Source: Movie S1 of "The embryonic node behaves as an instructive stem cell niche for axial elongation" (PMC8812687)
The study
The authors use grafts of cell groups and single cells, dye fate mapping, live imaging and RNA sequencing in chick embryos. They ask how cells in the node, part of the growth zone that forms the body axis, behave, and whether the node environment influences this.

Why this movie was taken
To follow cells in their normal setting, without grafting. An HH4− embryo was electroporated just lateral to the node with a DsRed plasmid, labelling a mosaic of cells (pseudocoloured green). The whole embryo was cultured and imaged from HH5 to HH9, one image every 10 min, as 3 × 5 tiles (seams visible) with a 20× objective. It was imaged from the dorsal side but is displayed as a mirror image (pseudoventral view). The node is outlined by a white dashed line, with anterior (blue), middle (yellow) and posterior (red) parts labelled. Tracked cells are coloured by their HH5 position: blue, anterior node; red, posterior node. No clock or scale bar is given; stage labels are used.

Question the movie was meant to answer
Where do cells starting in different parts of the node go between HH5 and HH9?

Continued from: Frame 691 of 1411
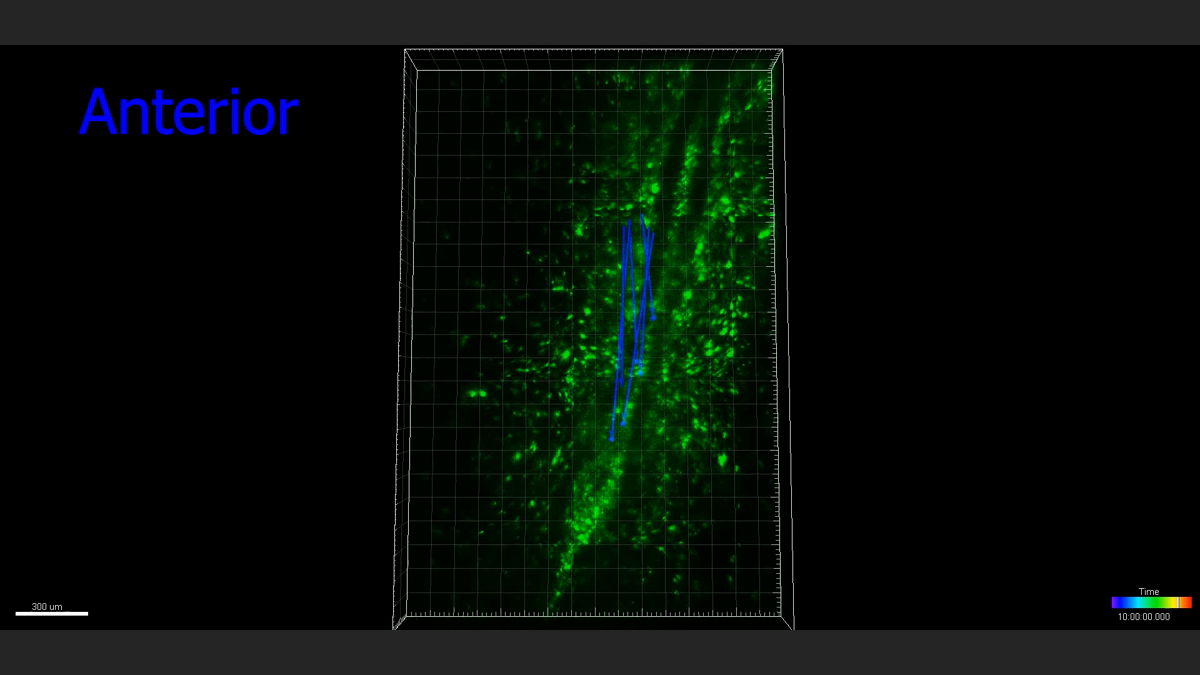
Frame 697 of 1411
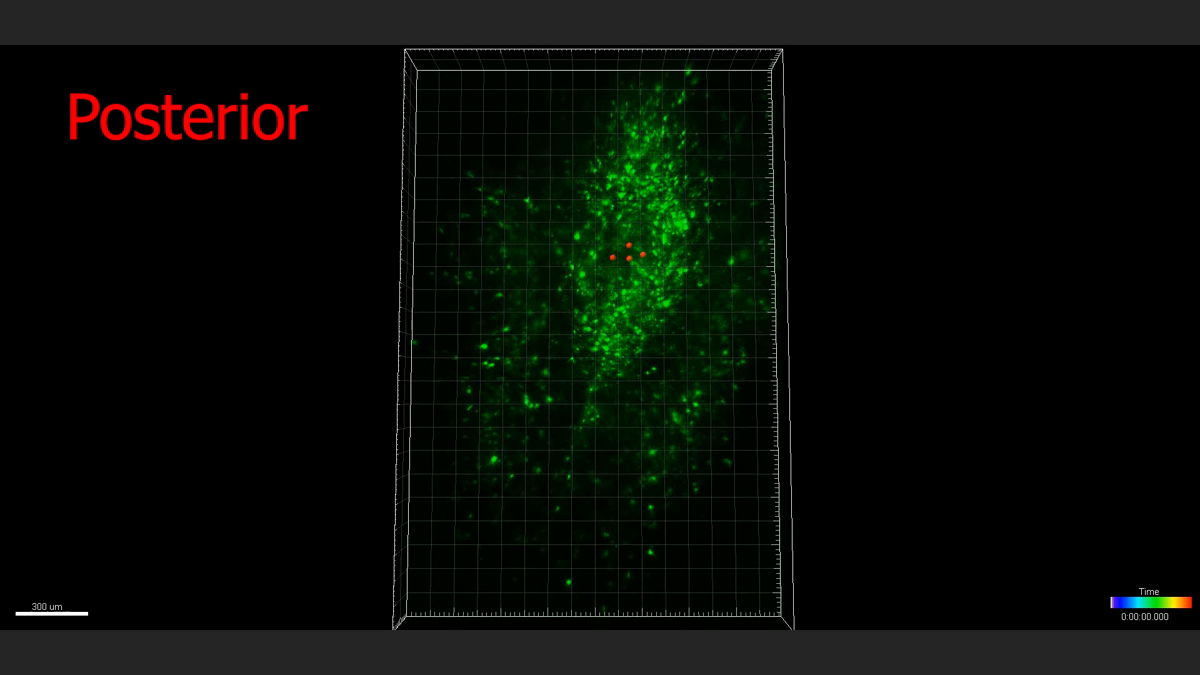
The embryo has not reversed its development: the clock is back at zero, and the same HH5 embryo is shown again so that the posterior node cells can be followed. The four tracked cells lie side by side across the midline, in a group roughly 130 µm wide but only about 50 µm long, within the sparsely labelled node. They begin about 50 µm tailward of the anterior group, which gives them only a small head start.

Seen against the 10 h state, the starting tissue shows how strongly the midline is remodelled. The broad DsRed domain, about 500 µm across here, ends as a much narrower band farther tailward, consistent with convergence and extension along with regression. Anterior cells were displaced by roughly 400–900 µm. If posterior cells are more often resident, they should stay grouped and keep pace with the regressing node instead of stringing out along the axis. That remains untested.

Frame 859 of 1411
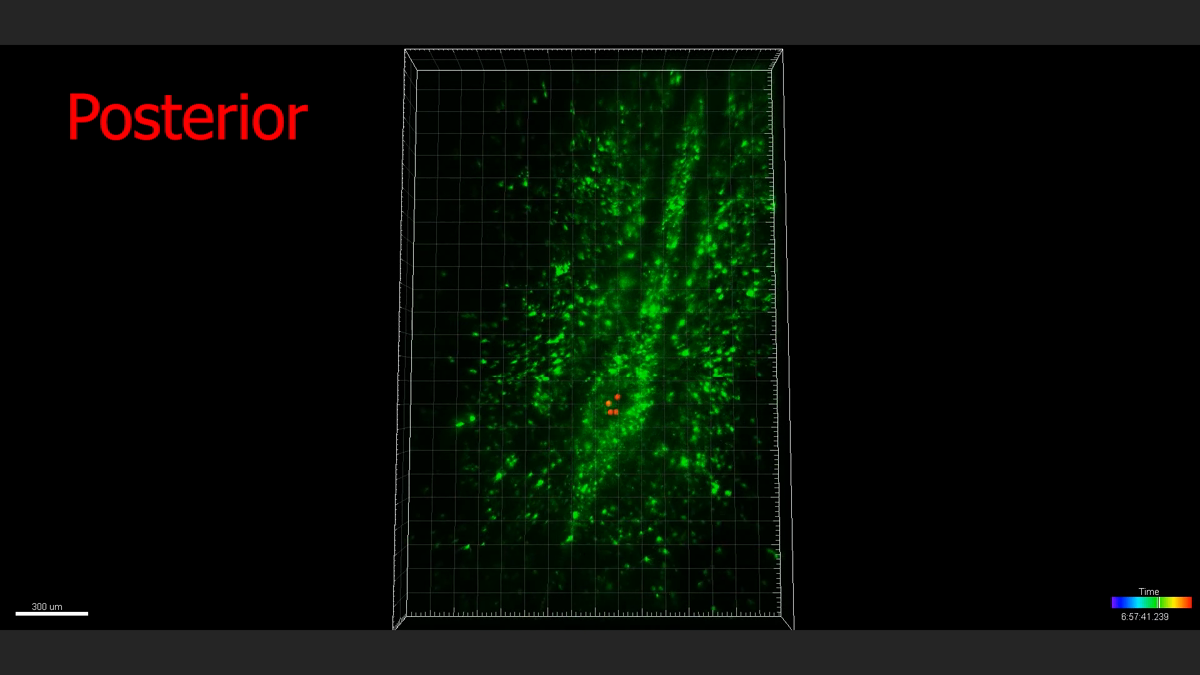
Unlike the anterior group, all four posterior node cells stay together and keep pace with the regressing node. Over about 7 hours they move roughly 600–650 µm tailward, speeding up from about 70 to 110 µm per hour, and none is left along the midline. The group narrows from about 130 to 40 µm but stays only about 60 µm long. The cells therefore converge toward the midline without stringing out, whereas by a similar time the anterior group had roughly tripled in length.

They remain in the sparsely labelled pocket, probably the node, while the tissue ahead narrows into the notochord or floor plate rod. This supports residency for the posterior cells. Adhesion, signals retained in the node or simple transport with the surrounding tissue could each hold them there, and the movie cannot tell which. With four cells and no division visible among them, this shows a clear tendency rather than self-renewal.

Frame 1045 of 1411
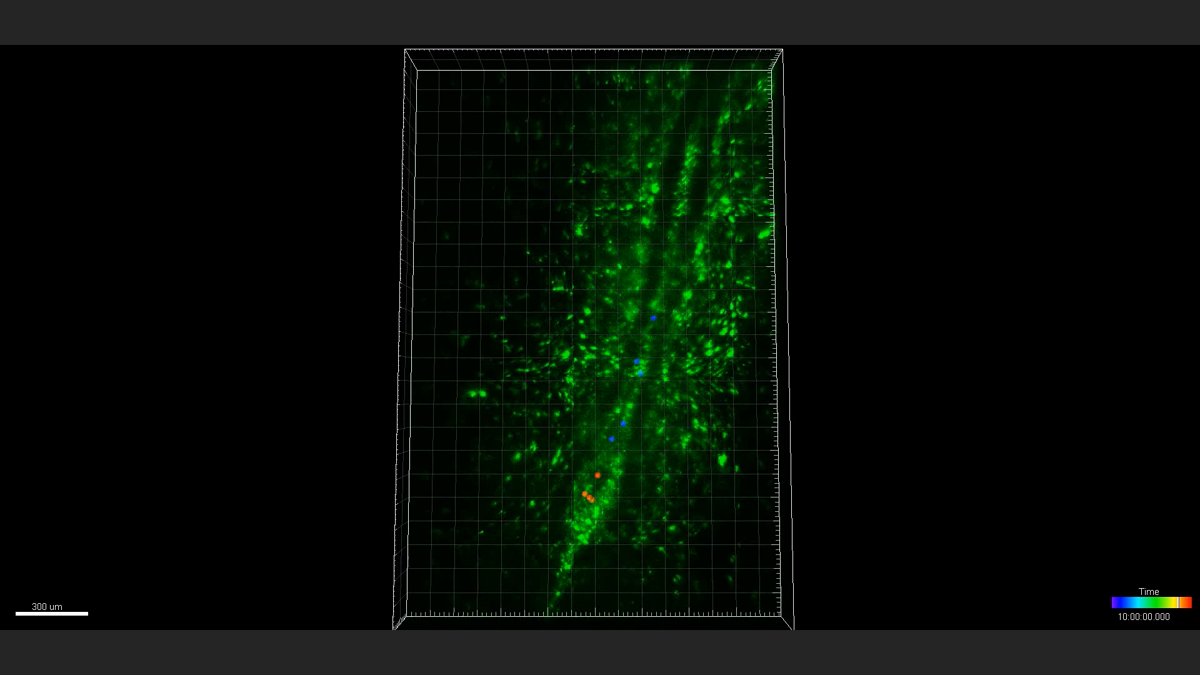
The posterior node cells complete the journey with the regressing node, while the anterior cells end strung out along the axis ahead of them. From about 7 to 10 h the posterior cells move another 330–380 µm tailward at a steady 110–120 µm per hour, about 1 mm in total, and end in the front of the dense DsRed domain, probably the node region. Three remain within about 40 µm of one another, but one now lags by about 80–100 µm. This cell was already the most headward of the four at the start. It could be starting to leave, or the tissue around it may simply be stretching.

With the anterior cells shown again at 10 h, the five still tracked span about 500 µm along the midline. The nearest is about 150 µm ahead of the lagging posterior cell, against a starting gap of about 50 µm, so head-to-tail order is preserved. Whether the leading anterior pair has left the node stays undecided, because the node's front edge is not marked. These tracks support preferential posterior residency, but cannot show whether position merely predicts it or the node environment imposes it.

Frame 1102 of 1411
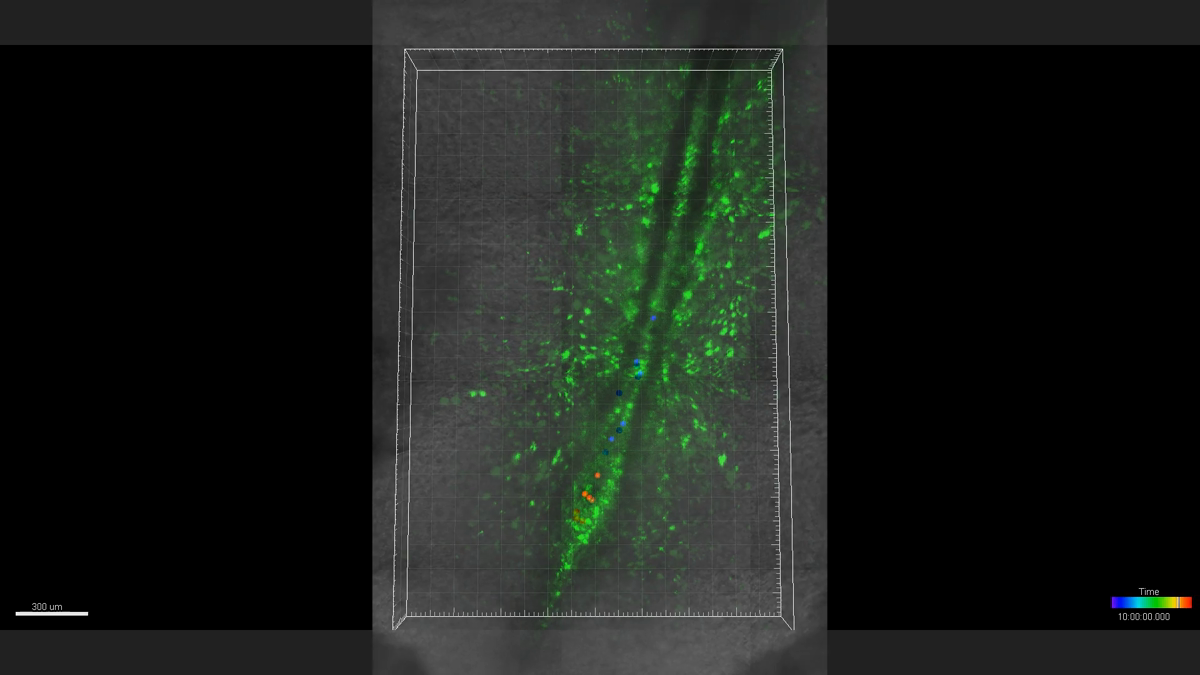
The embryo does not develop further here: the clock stays at 10 h and the bright tracked cells hold their places. The second, fainter set of tracked cells belongs to a slightly enlarged, transmitted-light view fading in, so the posterior cells have neither divided nor moved tailward.

This view supplies anatomy that DsRed alone lacked. Paired dark bands, probably thickened neural folds, flank the midline rod and appear to spread apart around the dense DsRed domain. Most anterior node cells therefore lie along the newly formed axis, beneath or within the neural plate, while posterior cells remain at its caudal end, where the node is expected. This supports the earlier distinction between leaving and resident cells, although notochord and floor plate remain inseparable.

One faint anterior mark, between the middle pair and leading pair, has no bright counterpart. It lies close to where the sixth cell's track ended at about 7.6 h, so it probably shows where that cell was last followed, not where it lies now.

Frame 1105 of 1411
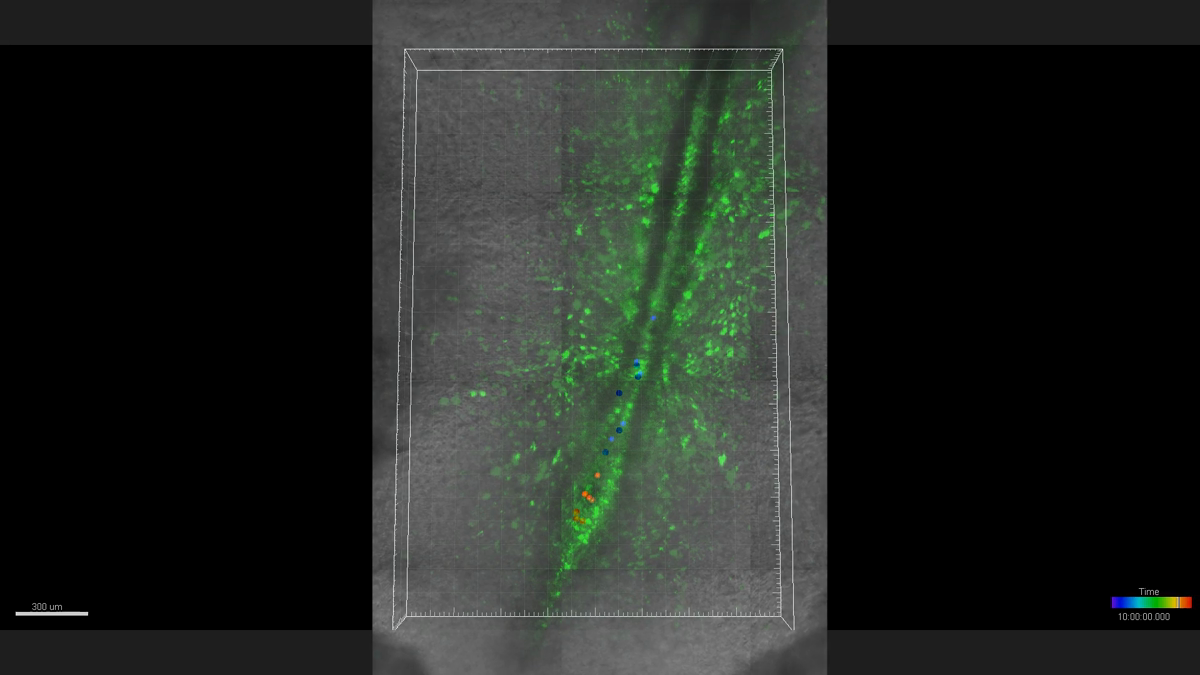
The embryo remains at the 10 h stage and no labelled cell moves, because the transmitted-light view is still replacing the fluorescence view. As it strengthens, most of the second set of tracked marks pair with bright counterparts as slightly enlarged copies: four anterior cells and the tight posterior trio. The lagging posterior cell has no separate copy, probably because its copy falls on the bright trio, so this is not evidence that it has left or died.

The unpaired anterior mark is now distinct, roughly 50 µm to one side of the file formed by the others. It matches the place where the sixth cell was last followed, beside the two leading cells, which have since moved on by more than 100 µm. Its off-midline place is therefore weak evidence that this cell entered tissue beside the midline, such as neural plate or medial somite territory. A darker midline continues tailward from the dense DsRed domain, probably remaining streak, which fits the posterior cells lying near its front, where the node is expected.

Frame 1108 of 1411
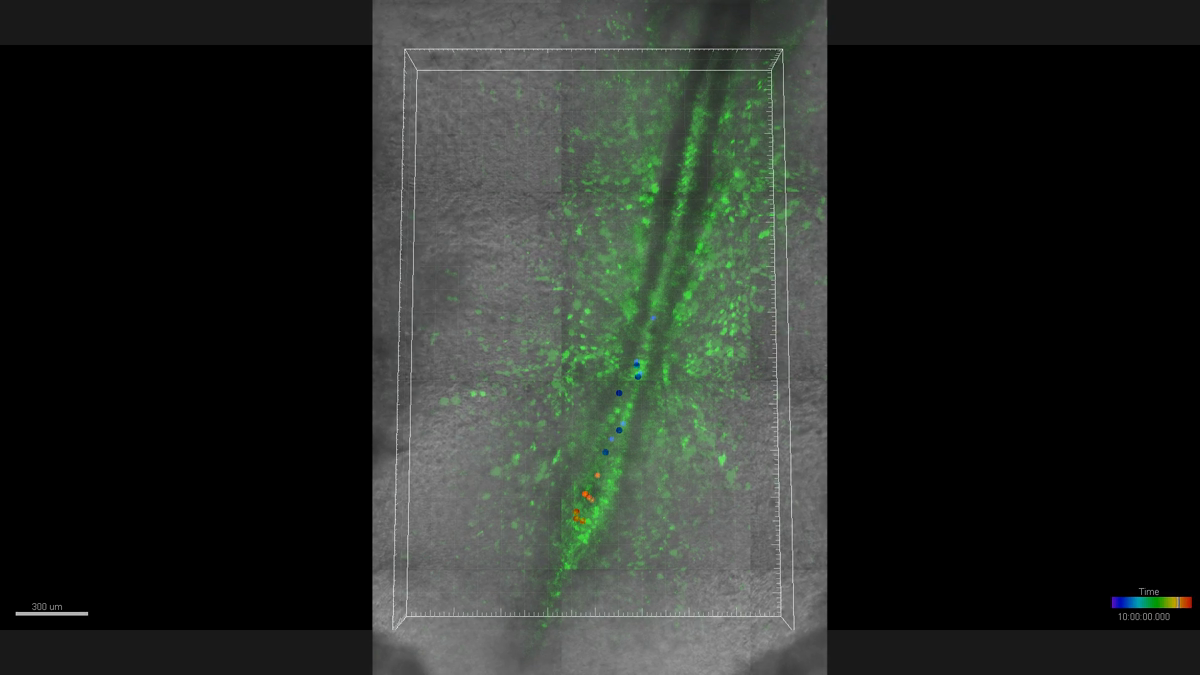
The embryo is unchanged at 10 h: every tracked cell holds its place, and the enlarged transmitted-light view simply strengthens over the fluorescence view. The darker marks are therefore copies of the same cells, apart from the unpaired anterior one, so neither group has gained members by division.

The added tissue contrast places that unpaired mark just beside the DsRed-labelled midline rod, near one of the paired dark bands. Because it probably records where the sixth cell was last followed at about 7.6 h, its neighbourhood at 10 h cannot assign that cell to neural plate, paraxial tissue or notochord. The anterior cells just ahead of the mark stay close to the rod. The posterior trio sits in the front of the dense DsRed domain, where the dark bands have diverged, and labelled cells taper from there into the probable streak. This again fits posterior cells remaining in the regressing node region while most anterior cells are left in the axis.

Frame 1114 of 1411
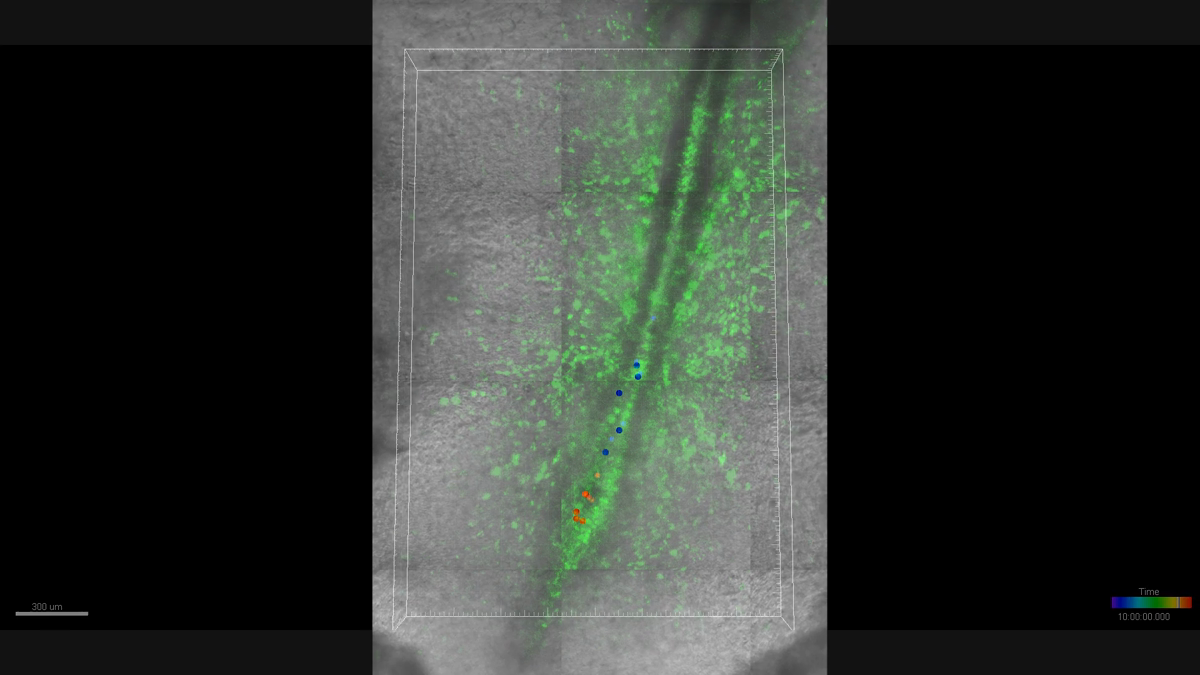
The embryo is still at 10 h. No cell moves or divides, and the extra DsRed profiles are enlarged copies appearing as the fluorescence view gives way to the transmitted-light view. This fading shows which marks belong to which view. In the anatomical view, the lagging posterior cell remains as a distinct mark just ahead of the trio, as suspected earlier. All four posterior cells are therefore accounted for at the front of the dense DsRed domain, probably the regressing node.

The anterior group is less complete. The most headward cell, the one left behind first, is fading without a visible counterpart between the dark bands. It is probably just unmarked in this view, so its fading is no evidence of death or movement. The unpaired off-midline mark lies too far tailward to be an enlarged copy of it. The two views therefore mark different anterior sets: four cells in common, the headward cell only in the fluorescence view, and the probable last-followed place of the sixth cell only here.

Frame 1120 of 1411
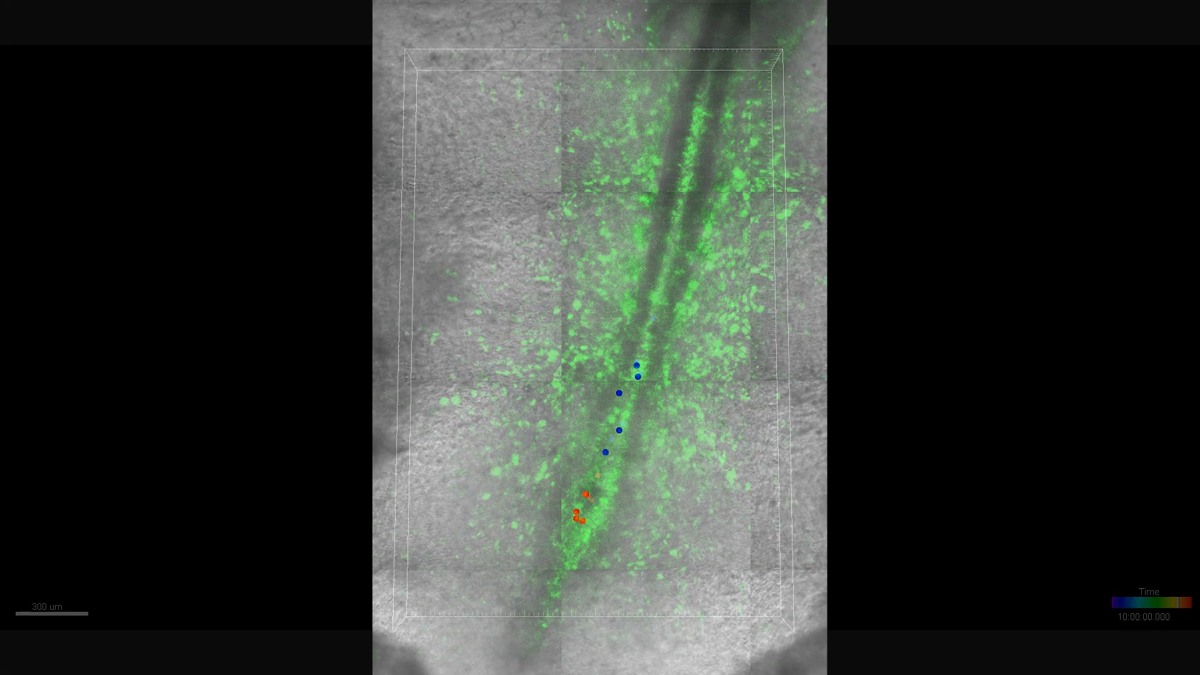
The embryo stays at 10 h and no cell moves, divides or leaves. The fluorescence view has now almost gone, leaving the anatomical view with five anterior and four posterior marks. The most headward anterior cell has nearly disappeared without a counterpart, so it is probably just unmarked here. The off-midline anterior mark has no cell tracked to 10 h behind it and probably shows where the sixth was last followed.

The anatomy sharpens the contrast between the groups. The two most headward marked anterior cells lie on the DsRed rod between the paired dark bands, so they are already part of the formed axis, probably in notochord or floor plate. The other marks string out tailward, where the bands diverge. The posterior trio and lagging cell lie beside a small, sparsely labelled pocket flanked by dense DsRed tissue. That pocket resembles the sparsely labelled node they started in, which supports residency, though no node outline confirms it.

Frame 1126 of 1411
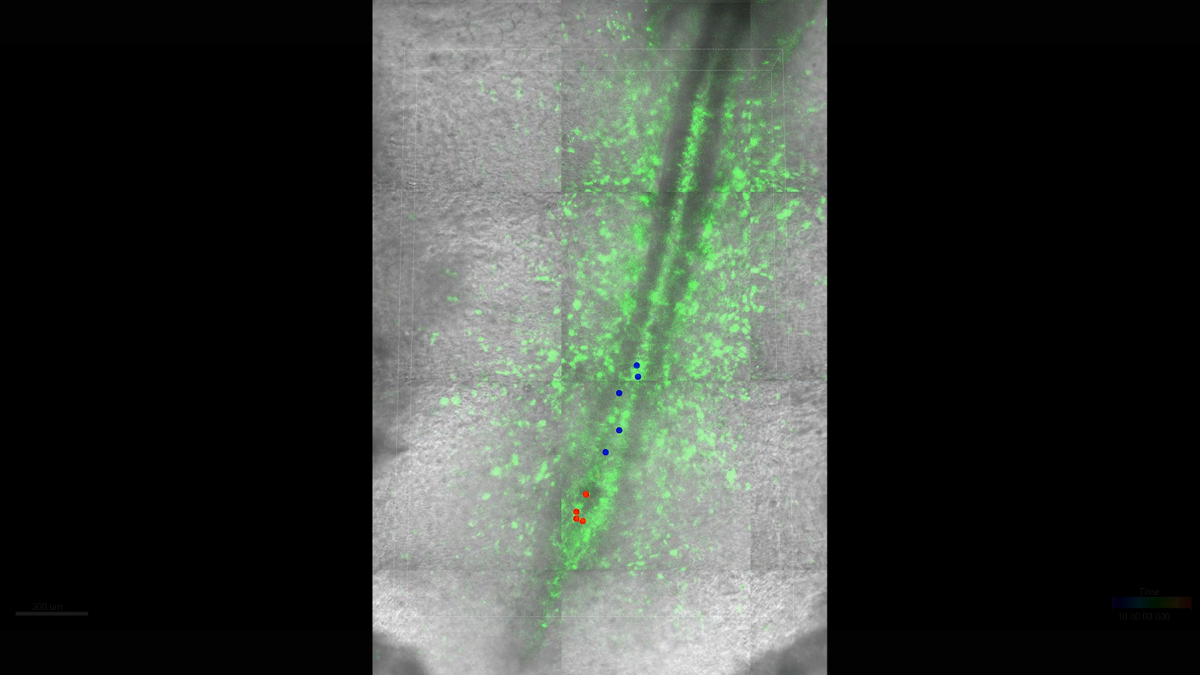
The embryo remains at 10 h, and every tracked cell and labelled neighbour holds its place as the last of the fluorescence view disappears. Neither group therefore gains, loses or moves a cell.

With the overlapping copies gone, the four posterior cells can be placed more securely. The lagging cell sits at the edge of the small, sparsely labelled pocket and the trio lies close beside it, with dense DsRed tissue around them and the probable streak trailing behind. The pocket's darkness in both fluorescence and transmitted light would fit a node pit, though this is a guess until the node is outlined. If so, the lagging cell is still in the node and its lag need not mean exit.

Five anterior marks remain ahead of the pocket, strung along or just beside the DsRed rod, one of them probably only the place where the sixth cell was last followed. The most headward cell of the previous view has vanished without any movement, which supports its being unmarked here rather than lost.

